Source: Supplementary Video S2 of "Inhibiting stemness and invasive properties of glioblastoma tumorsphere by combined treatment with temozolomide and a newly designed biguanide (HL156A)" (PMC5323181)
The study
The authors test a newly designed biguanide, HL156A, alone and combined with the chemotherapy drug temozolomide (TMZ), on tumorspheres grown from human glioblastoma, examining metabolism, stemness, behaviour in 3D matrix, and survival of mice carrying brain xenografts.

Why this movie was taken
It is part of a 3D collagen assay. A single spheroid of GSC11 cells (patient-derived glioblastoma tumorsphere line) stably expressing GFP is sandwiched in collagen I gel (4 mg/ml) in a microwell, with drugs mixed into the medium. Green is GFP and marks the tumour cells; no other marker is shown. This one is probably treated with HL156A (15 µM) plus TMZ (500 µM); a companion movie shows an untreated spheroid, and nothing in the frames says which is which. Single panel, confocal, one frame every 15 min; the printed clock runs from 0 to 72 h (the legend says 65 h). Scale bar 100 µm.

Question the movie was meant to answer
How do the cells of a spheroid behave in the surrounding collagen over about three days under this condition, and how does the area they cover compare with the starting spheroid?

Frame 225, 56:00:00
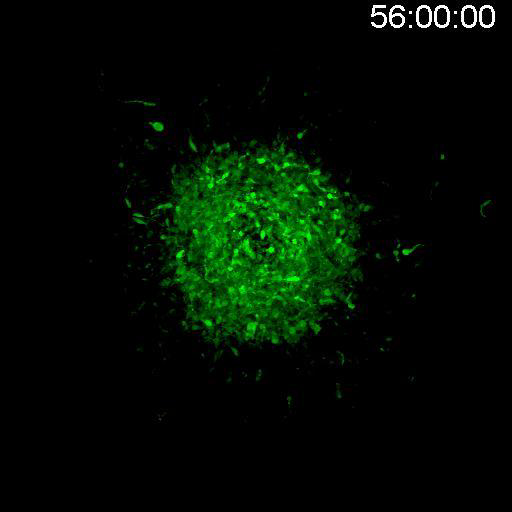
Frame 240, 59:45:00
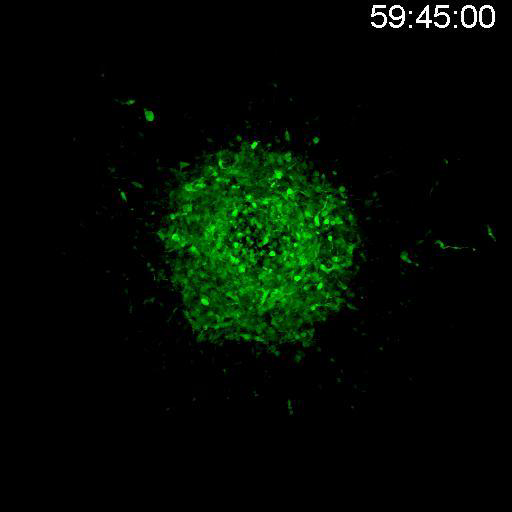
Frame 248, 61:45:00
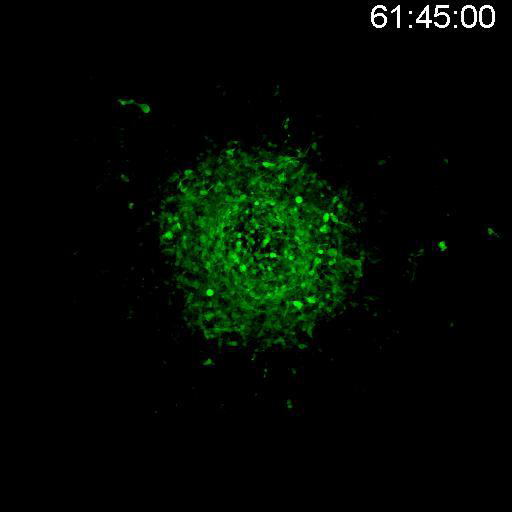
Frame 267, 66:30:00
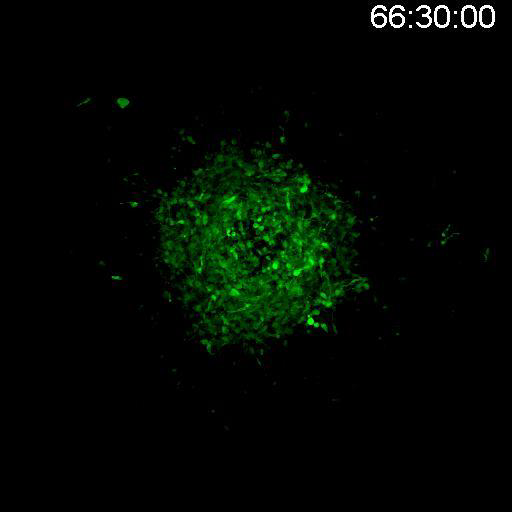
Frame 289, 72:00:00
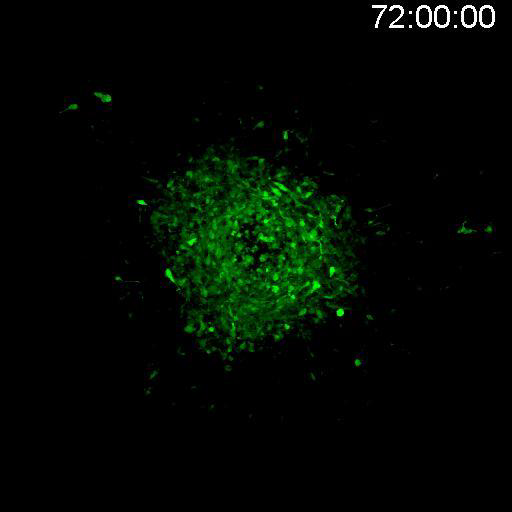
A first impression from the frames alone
Cells around the opening centre form a concentric shell, while rim cells point outward. Seen: at about 61–64 h, elongated cells and processes beside the central gaps curve around them, and long bright cells on both flanks at 63:45 also lie along the circumference. Separate rounded cells occupy the middle. The right rim instead formed a roughly radial fringe at about 41.5 h. The spheroid therefore seems to sort into rounded core, tangential shell and radial edge, which the notes do not describe. Known: contractile cells in rings align along hoop tension, and collagen pulled by spheroids aligns radially. Inference: the shell may carry tension that keeps the gap open and the outline steady after 56 h. Alternatively, cells could simply be crowded along the edge of a void, or projection could exaggerate the pattern.

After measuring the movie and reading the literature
Cells weakly encircle a glioblastoma spheroid's opening centre
In an untreated brain-tumour ball in collagen, cells in a ring around the darkening centre come to lean weakly along the circle, while only scattered cells beyond the ball's edge point outward; a drug-treated ball shows a weaker version.

Two things cannot be tested here: whether the pattern survives in single optical sections, and whether any tension exists. The first reader saw a rounded core, a tangential shell and an outward-pointing rim. One of these three holds up.

The shell is seen, and weak. At 56-72 h, 100-160 µm from the centre, 75 of 145 elongated objects lie within 30° of the circumference and 24 within 30° of the radius. Since cells recur between frames, I repeated this in three frames eight hours apart: 26 of 47 against 5. Image texture agrees in all twelve sectors and exceeds isotropic synthetic images. Three detection thresholds give the same answer.

Some measurements weaken it. Objects at this radius already leaned slightly tangential in the first twelve hours (34 against 21 of 89), so late onset rests on texture. The 63-65 h pair alone is not significant. The order and the central dimming share a slow trend, but detrended they are unrelated (r = 0.02).

The rim does not point outward: 66 of 167 objects there are tangential and 54 radial. Beyond it, 47 of 77 are radial. The centre holds too few objects to call rounded. Sorting was not shown, as no cell was tracked.

The supplied label is wrong. The supplement's still for untreated Video S1 is this movie's last frame; the still for treated Video S2 matches the other file. The treated spheroid shows a weaker version: 51 of 129 tangential against 33 radial, but 14 of 44 against 10 in separated frames, which is not significant. Its texture signal emerges only after about 64 h. With one spheroid per condition, no drug effect is claimed.

The likeliest cause is packing of elongated cells along curved boundaries, which is inference. Early edge cells were tangential too, and nuclei parallel to spheroid surfaces are published (PMC5993719); radially aligned outer cells are also known (PMC4791242). Against simple lining, this movie's maximum lies 60-100 µm outside the dark centre, though in the treated spheroid it is at that centre's edge. A tension shell remains possible. The untreated outline does level off after about 52 h while the treated one keeps growing, but drug and shell strength differ, so this decides nothing. A changing section through a dome is also open, because Methods omit focal plane and projection.

The text passages read and Fig. 5 report covered area, not orientation. What is left as new is a weak inner band in one untreated spheroid: a small case of a known kind.

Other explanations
1. Contractile hoop-tension shell holding the gap open and the outline steady (about 12%). For: broad band, real late plateau. Against: no force, actin or recoil data; s004 has a weaker late shell yet grows from 86 to 99 px over 52-72 h. That comparison is confounded by drug and by shell strength.
2. Optical section or projection through a dome (about 20%). For: Methods give neither focal plane nor projection, and brightness falls. Against: stable at three thresholds and present in a second movie. Not excluded.
3. Brightness-slope or compression bias (about 5%). Against: synthetic images near zero, all sectors agree.
4. Old outer surface left behind (about 10%). For: early edge and early r 40-64 objects are tangential. Against: the early edge maximum is at 72-80 px and the late one at about 40-64 px.
5. Collective rotation (about 3%): no consistent tangential flow in the band.

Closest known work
PMC5993719 (opened passages), nearest: in freely growing spheroids elongated nuclei lie parallel to the surface (median 77° from the normal), lost in agarose. Same: tangential bias. Differs: outer 100 µm, no invasion, no opening centre. Left as new: only a weak inner band in an invading glioblastoma spheroid.
PMC4791242 (opened passages): HT1080 spheroids in collagen, round core to elongated radial periphery. Same: radial outward order. Differs: no tangential layer in passages read.
PMC11069407 (opened passages): glioblastoma spheroids in collagen; notes fibres parallel to the tumour surface, radial further out. Differs: matrix fibres, not an inner cell ring.
PMC13639091 (opened passages): radial collagen; no tangential shell in those passages.
PMC4773852 and PMC10008632 (search openings only): radial collagen around spheroids; contraction opening a hole in smooth-muscle sheets.

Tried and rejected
Rotation: no consistent flow in the band; outer flow unreliable. Brightness-slope bias: too small in synthetic textures. Old surface: radius does not match. Dark-centre edge as reference: weakens the main signal, places the s004 peak at the edge. Order driven by central dimming: correlation vanishes after detrending. Rounded core and radial rim: not supported by counts. Label swap suspected from escaped-cell counts: settled by the supplement stills. Tension and single-section test: not possible here.

